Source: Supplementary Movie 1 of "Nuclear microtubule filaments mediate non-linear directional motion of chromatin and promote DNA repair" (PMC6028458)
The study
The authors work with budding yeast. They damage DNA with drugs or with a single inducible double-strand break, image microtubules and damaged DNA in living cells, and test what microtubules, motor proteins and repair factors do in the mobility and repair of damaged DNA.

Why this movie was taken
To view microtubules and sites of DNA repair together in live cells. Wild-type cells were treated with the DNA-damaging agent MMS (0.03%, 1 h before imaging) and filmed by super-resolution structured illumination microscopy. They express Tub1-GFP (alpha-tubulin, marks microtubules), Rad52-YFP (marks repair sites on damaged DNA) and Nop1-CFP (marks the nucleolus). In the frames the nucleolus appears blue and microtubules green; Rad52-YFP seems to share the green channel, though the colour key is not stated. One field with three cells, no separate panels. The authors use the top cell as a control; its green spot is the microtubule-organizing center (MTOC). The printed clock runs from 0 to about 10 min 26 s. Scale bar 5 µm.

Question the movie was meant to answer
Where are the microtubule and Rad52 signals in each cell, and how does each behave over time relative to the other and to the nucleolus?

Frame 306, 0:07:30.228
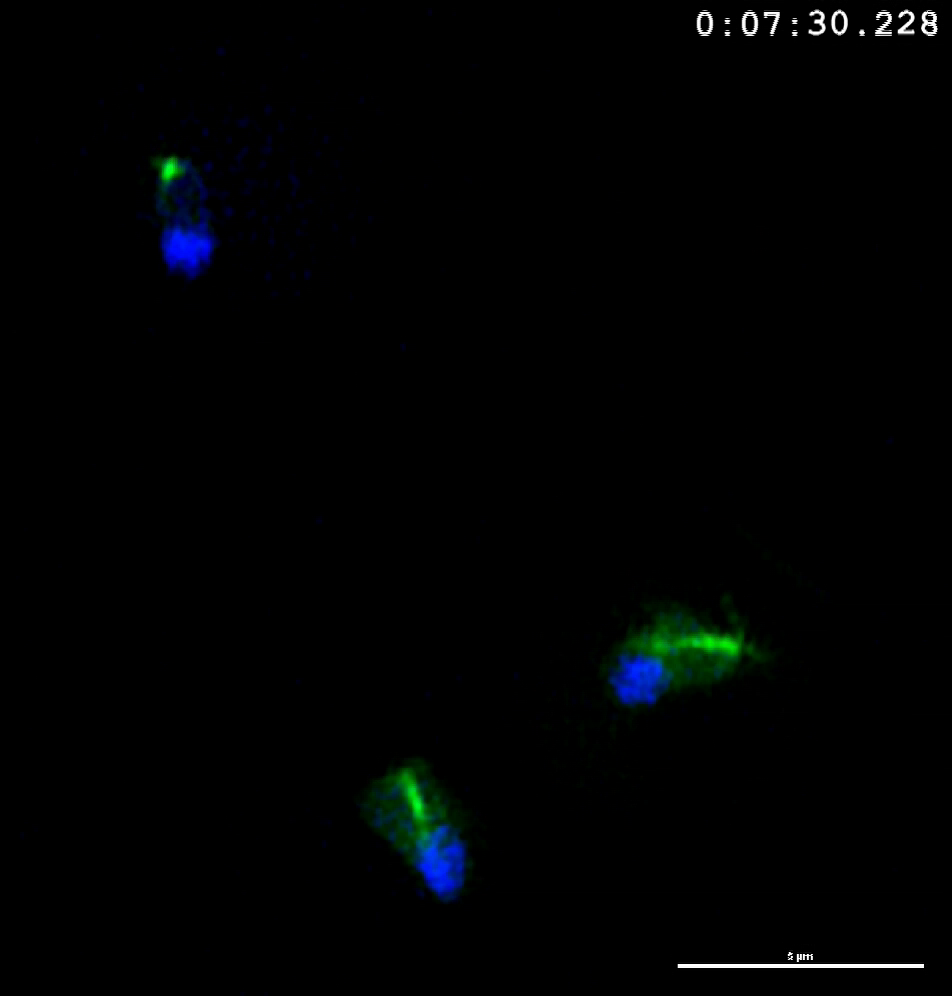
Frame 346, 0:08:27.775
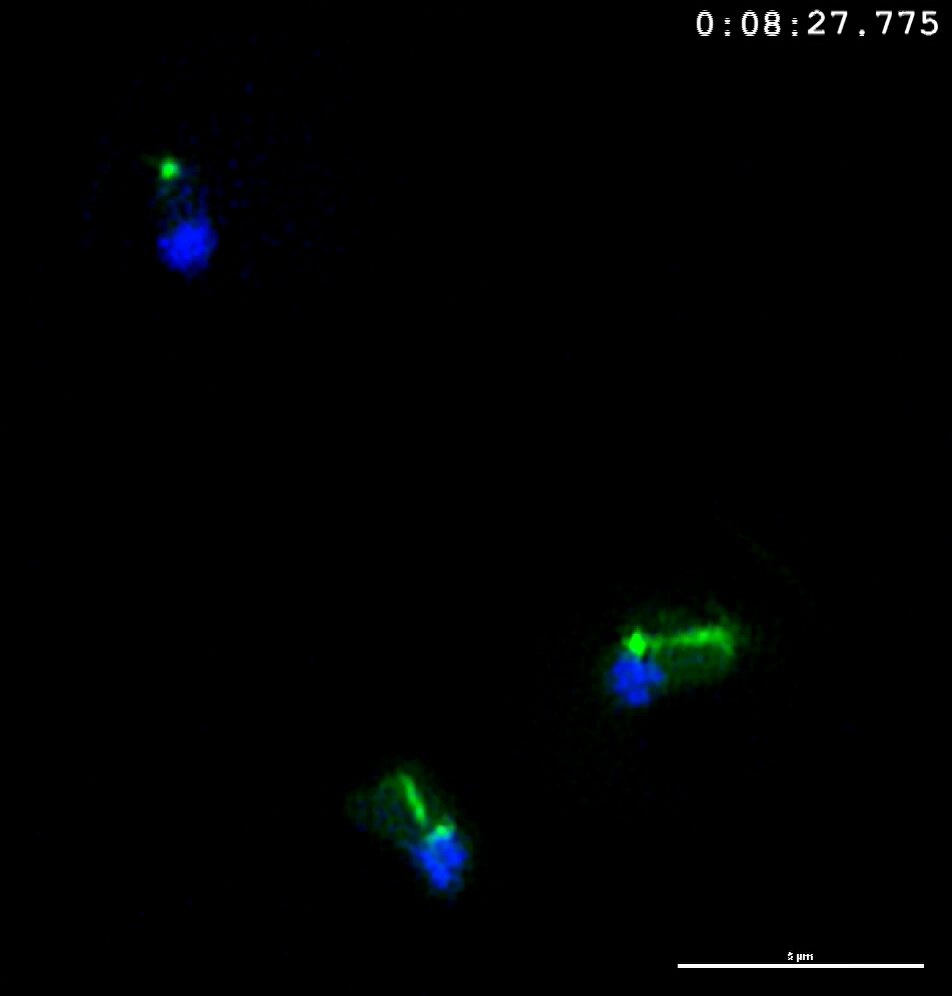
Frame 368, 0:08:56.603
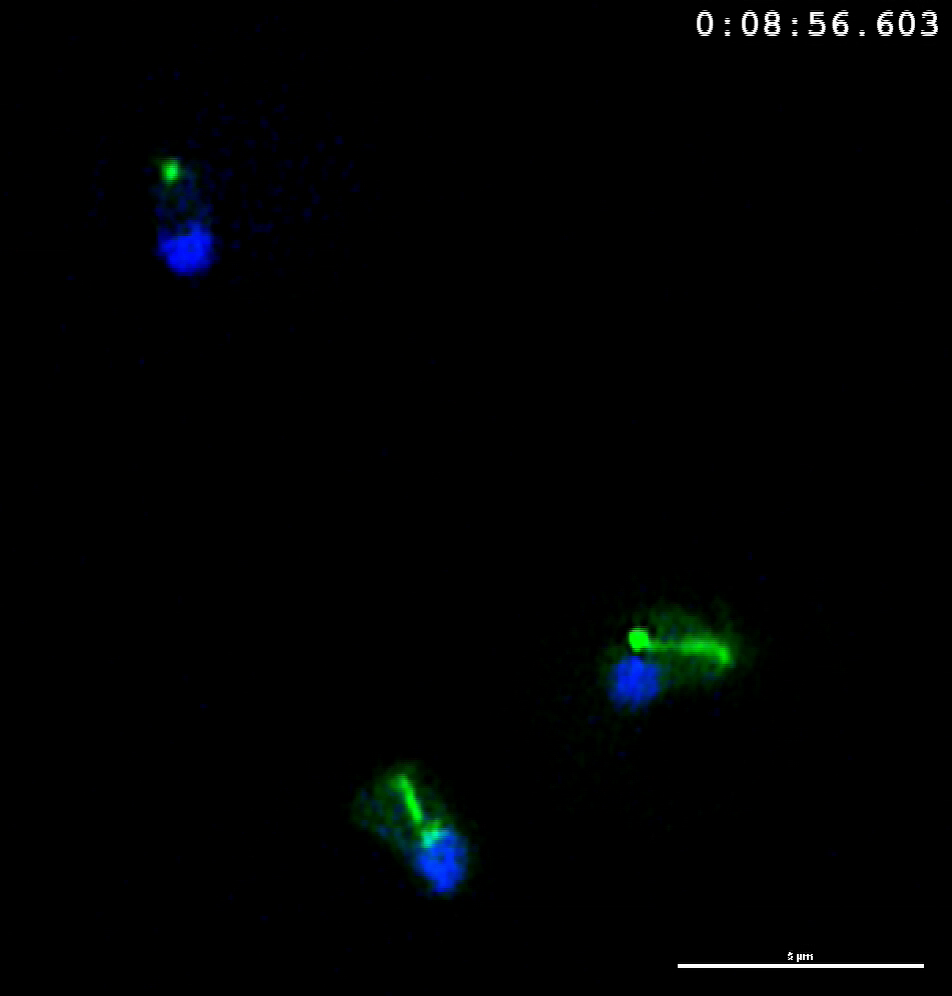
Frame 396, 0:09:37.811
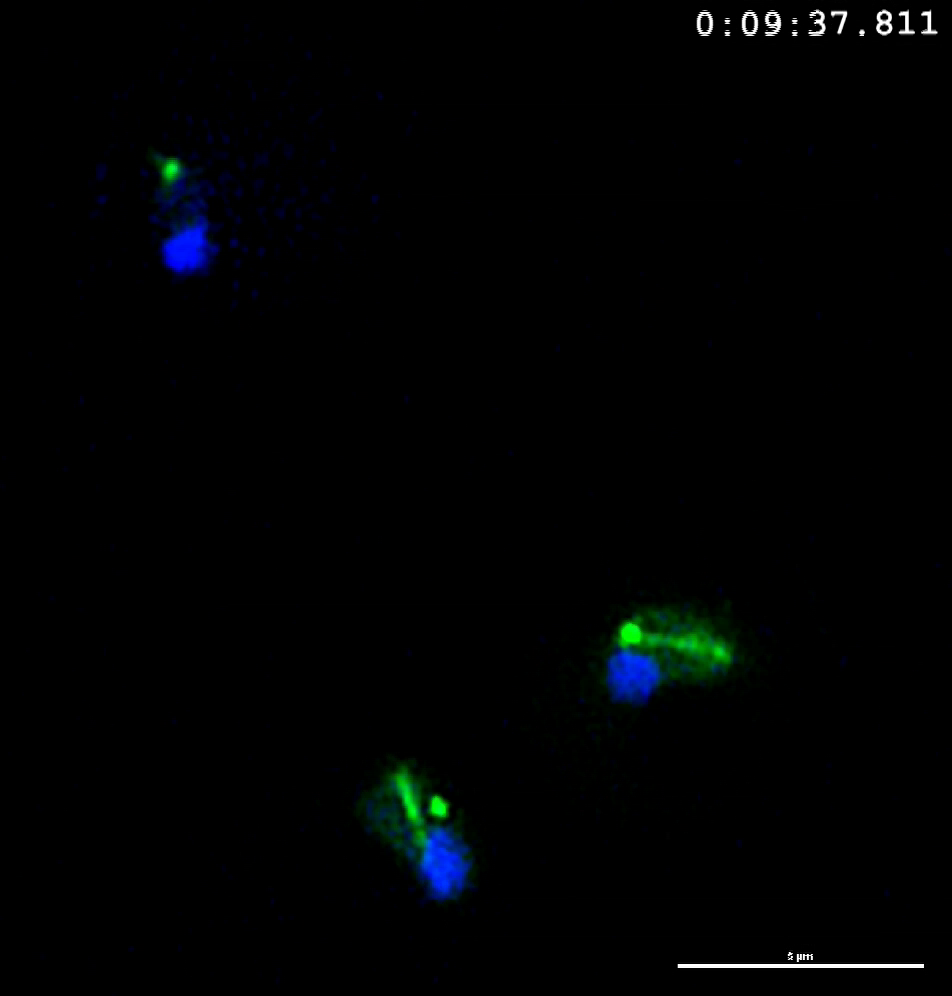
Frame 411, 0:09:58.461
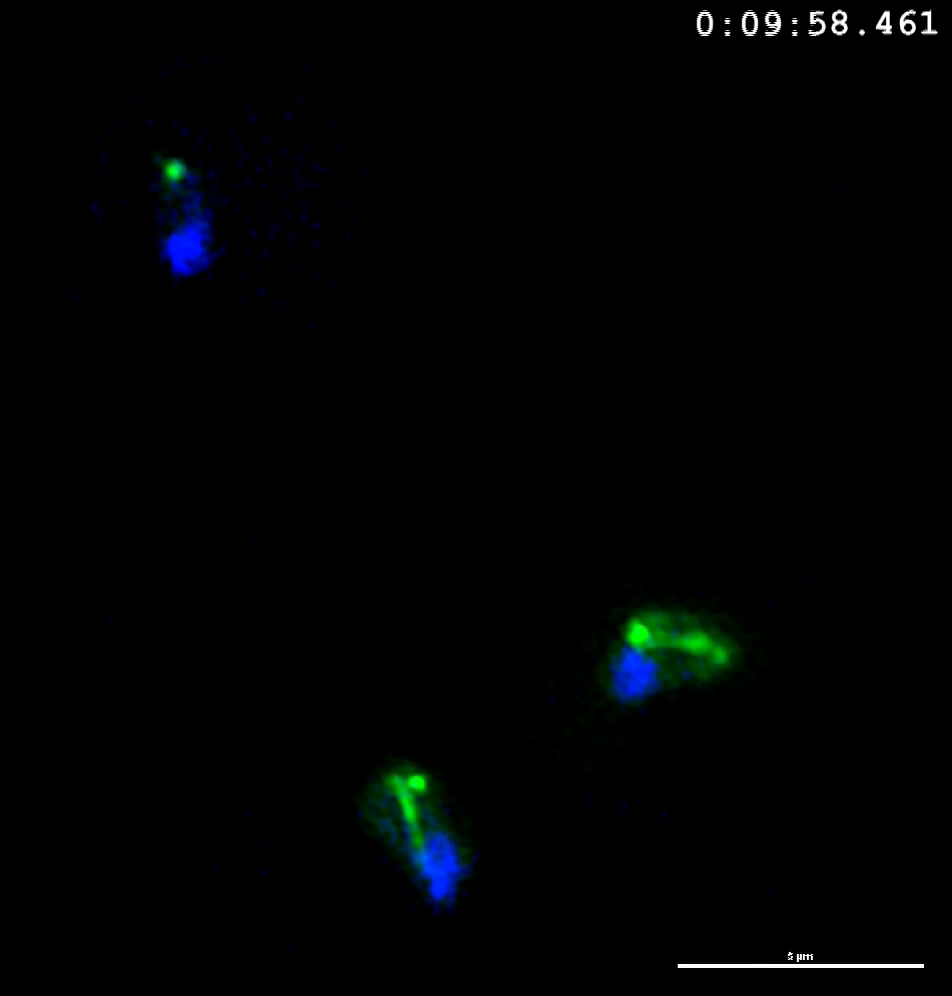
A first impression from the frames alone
The filament pivots about the focus while its probable MTOC end moves. During 508-537 s the pole end moves about 0.4 µm, the focus only about 0.1 µm, yet the faint distal strand keeps pointing at or reaching the focus. A straight filament fixed only at its pole should usually carry its tip with the pole or miss the site. Inference: the distal end may be linked to damaged DNA, or both may share an anchor at the nuclear edge, with a length change accommodating the pole motion. This reads the pole swing as a natural test of attachment. The focus lay within 0.3 µm of the filament line in all 20 sightings from 485 to 619 s, but 4 of 21 up to 209 s. Gaps at 523 and 605 s argue for a weak or renewable link.

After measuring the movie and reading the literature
Swinging nuclear filament does not prove DNA attachment
In one yeast nucleus a microtubule filament re-tilts as its pole end slides by 0.3–0.4 µm and so stays lined up with a DNA-repair spot, but it re-tilts in the same way when the spot is elsewhere or not seen, so this single swing does not show that the filament is tied to the spot.

The claim is that in the right-hand cell the filament's pole end swings while its far end stays aimed at a Rad52 repair focus, so the far end may be tied to damaged DNA. It rests on one swing in one cell. Depth, separate colours and cutting the link, the tests that would decide it, are not available.

The movement is real. The pole end moves 0.28 µm between window medians, up to 0.41 µm from 505 to 547 s, while the focus shifts about 0.08 µm. The focus lies within 0.3 µm of the filament line in 20 of 20 exposures, against 4 of 20 early ones. A rod carried by its pole without turning would miss the focus by 0.48-0.62 µm in 5 of 5 exposures; the actual miss is 0.11 µm or less. The filament therefore re-tilts. A strand reaches the focus in 19 of 20 exposures, and the gap may be a halo artefact.

Re-tilting is not special to the focus being there. Tilt follows pole height in all four time windows, at 1.11 degrees per pixel late and 1.19, 0.84 and 1.17 in three earlier windows when the focus was mostly elsewhere or not distinct. These correlations are partly built in, since both measures use the same filament. A virtual focus at the late position falls within 0.3 µm of the line in 30/31, 18/18 and 12/12 earlier exposures. The 20/20 thus reflects where the focus sits.

The hinge is uncertain. The best estimate is 0 to 0.1 µm from the nuclear centre, with the focus at -0.67 µm; the method finds planted hinges correctly, but the bootstrap is too wide to exclude the focus.

Several results favour a link. True pairing beats a full shuffle (p=0.003), the nearest stretch of filament drifts with the focus (r=0.80, steps r=0.51), and one control window fits more loosely (5/12 within 0.15 µm versus 16/20). Slow shared drift or focus light could cause the first two. Against a link, the line does not follow the focus step by step.

The source paper already reads this cell as capture, and its Supplementary Fig. 2e,f draws filament angle and origin motion on it, including 485, 529 and 619 s. A later paper describes tubulin filaments projecting from Rad52 droplets to the long filament; another finds break-focus dynamics unaltered by nocodazole.

My reading: ordinary tilting of a confined filament, cause inferred (about 0.55), a real link about 0.3. Low interest.

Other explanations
1) Physical link of filament to focus (the authors' capture reading). For: 19/20 exposures with a strand, shuffle p=0.003, distal co-drift, and fewer captured foci in rad9Δ and kar3Δ in the paper (Fig. 2e). Against: same tilt-pole slope without a distal focus in 3/3 windows, no step-by-step following, hinge estimate 0.7-0.8 µm from the focus. About 0.3; capture may be true, but this swing does not test it. 2) Tip and focus share an anchor at the nuclear edge. For: focus-nucleolus distance stays 0.66-1.07 µm. Against: the focus drifts ~0.2 µm upward. About 0.1; not separable here. 3) Non-rotating rod carried by its pole: rejected in 5/5 exposures. 4) Whole-nucleus rotation or drift: nuclear axis changes only -16.3 to -14.7 to -12.9 degrees against a ~15-20 degree filament change, and the pole also moves in the nuclear frame; under 0.05 as sole cause. 5) SIM or focus artefact: saturated focus with dark halo can explain the gaps, not the pole motion.

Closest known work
Nearest: PMC6028458 (source, opened: passages and figures): same cell; capture, DIM angle change and pole motion all shown. Left over: the hinge and tilt-per-pole measurement, which argues against using the swing as evidence. PMC7000754 (opened passages): same group; Rad52 droplets concentrate tubulin and project aster-DIMs that reach the long DIM before stable capture, a more direct tether claim with separate detection of GFP and YFP; no pole-swing test in the passages read. PMC6415866 (opened passages): with nocodazole, Ddc2 break-focus distribution and dynamics were unaltered, so microtubule involvement is disputed there; site-specific breaks, not MMS, and no filament imaging in the passages read. PMC4863148 and PMC4127178 (abstract openings only): microtubules pivot about the spindle pole to find kinetochores; here the pole itself moves and the target is a repair focus.

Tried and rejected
First submission's title claim that the hinge is mid-nucleus: withdrawn as firm, because its bootstrap excluded columns near the focus; the unrestricted one is wide. Its minimum-SD column could not have chosen the focus (synthetic focus hinge returned -0.24, the window edge). Line fits alone for the hinge are biased to the fit centre. Line fits at k49-53 failed because the focus mask hid the filament; left out of the virtual-focus control. Early distal ridge heights jumped onto an off-filament focus (k5, 7, 25, 28), so pole-distal regressions were not used. The first synthetic run crashed and was repeated. Bottom cell: looked at only; its filament appears to keep pointing to the nucleolar end while the focus roams, not measured. No 3D confined-filament simulation was made.

